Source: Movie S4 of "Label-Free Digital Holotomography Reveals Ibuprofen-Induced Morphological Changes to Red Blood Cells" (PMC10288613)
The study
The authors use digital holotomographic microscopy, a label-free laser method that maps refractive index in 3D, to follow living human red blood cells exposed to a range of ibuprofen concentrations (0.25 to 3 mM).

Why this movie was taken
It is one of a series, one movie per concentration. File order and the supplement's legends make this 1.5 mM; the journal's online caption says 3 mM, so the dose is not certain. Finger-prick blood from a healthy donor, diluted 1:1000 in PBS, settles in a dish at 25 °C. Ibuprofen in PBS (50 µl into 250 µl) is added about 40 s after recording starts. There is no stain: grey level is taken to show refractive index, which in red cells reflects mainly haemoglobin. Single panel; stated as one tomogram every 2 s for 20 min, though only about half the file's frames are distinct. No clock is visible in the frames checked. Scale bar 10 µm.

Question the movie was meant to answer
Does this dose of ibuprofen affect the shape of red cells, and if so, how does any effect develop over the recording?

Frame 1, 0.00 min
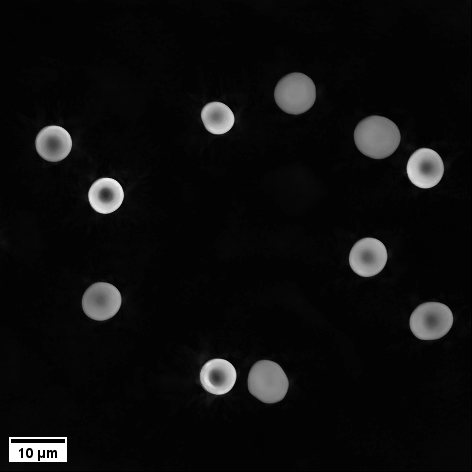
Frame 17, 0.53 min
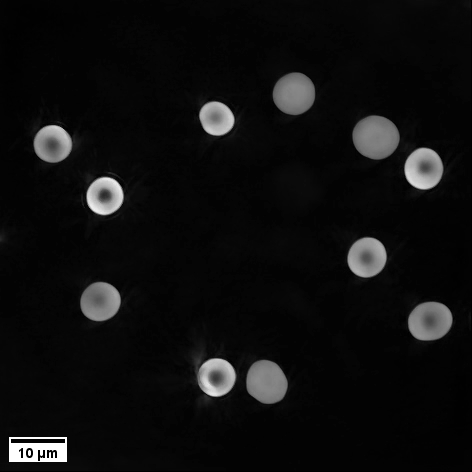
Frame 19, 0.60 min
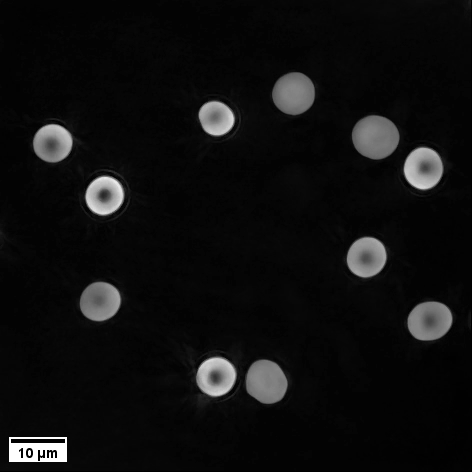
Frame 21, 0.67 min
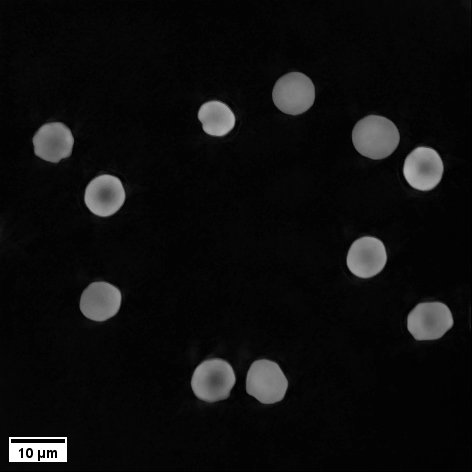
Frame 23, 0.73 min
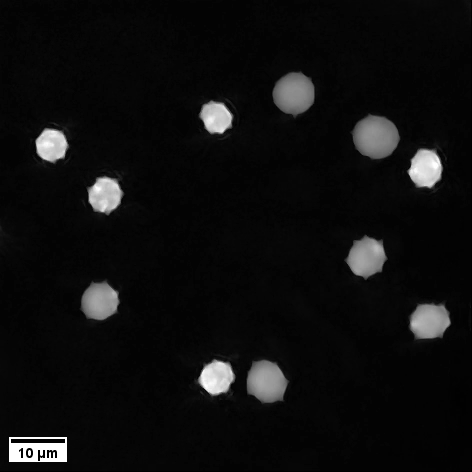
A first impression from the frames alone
Baseline state of a red cell predicts how far it rounds and whether it relaxes. Frames: the five thick-rimmed cells become the smallest and strongest in signal and do not re-widen. The three broad uniform cells narrow least, keep a weak signal and relax most. The intermediates fall between, although all share one bath. Inference: surface-to-volume ratio, haemoglobin concentration, cell age or glass adhesion sets the threshold for the same leaflet imbalance. A population mean would hide this. Eleven cells from one donor is a small sample, and the baseline classes may partly reflect adhesion.

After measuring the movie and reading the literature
Starting shape sets red cells' ibuprofen response
At the highest ibuprofen dose all eight dimpled red cells in one dish re-widened less than the three broad flat-looking ones, but at the two lowest doses all sixteen dimpled cells re-widened more than the four broad ones, so starting shape goes with how far a cell moves rather than with fixed resistance; the cause is untested.

What cannot be tested comes first: no contact area, cell age, density or true volume is available, and the motion test for attachment at injection was negative in four of four movies. So the cause is open.

What is seen is clear. When ibuprofen arrives all eleven cells crenate. The five with a thick rim and deep dimple lose 24-34 % of projected area by two minutes and regain 2-3.5 %. The three broad uniform cells lose 11-15 %, regain 11-17 % and end at 95-104 % of their starting area. Three intermediates narrow like the dimpled cells but regain 7-10 %. All eight non-uniform cells re-widen less than all three uniform ones, and the trend survives four thresholds. A thick-rimmed and a uniform cell 9 µm apart differ fully, which argues against uneven drug. Starting width, however, predicts as well as dimple depth, and the two are not separable at high dose.

The interpretation must change. A fixed threshold or resistance would give the same order at every dose. At 1.5 mM the order is similar but weaker (8 of 10 cells; -0.55, p 0.07; gone without the uniform cells). At 0.5 and 0.25 mM it reverses: 16 of 16 non-uniform cells re-widen more than the four uniform ones (+0.89, +0.93). Part of that is simply that dimpled cells had moved further, since recovered fraction does not track dimple there. The steadier feature is amplitude: eight of nine uniform cells narrow less than every other cell in their movie.

At their narrowest, thick-rimmed cells have the outline of spheres of 65-107 fL, ordinary red-cell volumes; uniform cells would need 181-222 fL. I infer near-balls against cells that remain flat. Contact with the dish could hold the latter: spicules sit at the rim by eye and pooled pre-drug jitter is lower, but jitter shows nothing in the main movie alone. The dish is polymer, not glass, and uniform cells occur in it undrugged. Grey level partly reflects thickness and is clipped in bright cells, so it does not show haemoglobin concentration.

The paper gives field means and single example cells; Figure 4 renders the differences without comment, and Figure S4 averages them. Figure 4E and Table S6 indicate this movie is 3 mM. Geometry-dependent echinocyte shape and irreversible spheres are known. Left as new is the per-cell association and its opposite direction by dose: 43 cells, healthy-donor blood, one field per dose.

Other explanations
1. Display or segmentation artefact. For: clipping; thin cells look dim; integrated grey falls by up to 13 % at 1.5 mM and 3-10 % at 0.25 mM, more in dimpled cells. Against: area result stable over four thresholds in the main and 0.25 mM movies, and opposite in sign under one pipeline. 0.07 for areas; 0.7 that grey mostly reflects thickness, not haemoglobin concentration.
2. Intrinsic differences (surface-to-volume ratio, haemoglobin, age). For: cells differ in starting width; models make echinocyte shape depend on reduced volume. Against: sign reversal argues against a single fixed resistance; all 11 cells in the main movie transformed. No density, age or volume data. 0.35; can coexist with contact.
3. Uneven local drug. Against: a thick-rimmed and a uniform cell about 9 µm apart (217,376 and 267,381) differ fully. One pair only. 0.03.
4. Excursion size (cells that shrink more regain more). For: recovered fraction unrelated to dimple at low dose. Against: dimple-gain given narrowing remains 0.80 low, -0.70 high. 0.35 for much of the low-dose trend; does not explain high dose.
5. Uniform shape pre-dates the drug (settling, swelling or flattening). Supported: such cells are visible in the untreated polymer-dish image (Fig. S10B). Compatible with the best explanation.

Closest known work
Nearest opened, PMC10288613 (source): same cells, dose-dependent reversibility and spheroechinocytes. Differs: means and single examples.
Nearest opened outside it, PMC6474605 (passages): coarse-grained model of the stomatocyte-discocyte-echinocyte series; studies the effect of reduced volume, finds sphero-echinocytes stable, lists anionic amphipaths and nearness to glass as inducers. Same: geometry conditions shape. Differs: no live per-cell prediction and no dose reversal.
PMC11854928 (opened, passages): saponin dose decides echino-, stomato- or spherocyte; spherocytes irreversible. Differs: no per-cell baseline in the passages read.
PMC5989133, PMC8906515 (abstracts only): small sphero-echinocyte subpopulations in stored blood. PMC4406474, PMC10252257 (abstracts only): cell age changes shape, volume, deformability.
Left as new: only the per-cell association of starting shape with re-widening and its opposite direction at low and high dose. Nine title-and-abstract searches of open papers; older membrane literature not covered.

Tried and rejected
Half-of-peak area cuts into the dimple; replaced by a filled outline at half the local plateau. Displacement at injection as an attachment test: negative in 4 of 4 movies. Pre-drug jitter: positive only pooled and in 2 of 4 movies, and confounded by edge sharpness. Integrated grey as haemoglobin content: rejected (2D image, clipping, drift in other movies). At low dose the minimum falls at the start of my window (1.0 min), so the true narrowing may be missed. At 1.5 mM excluding uniform cells removes the trend (-0.32, p 0.37). No multi-cell 1 mM movie among those opened. P values are uncorrected for many comparisons; cells in a field are not independent experiments.

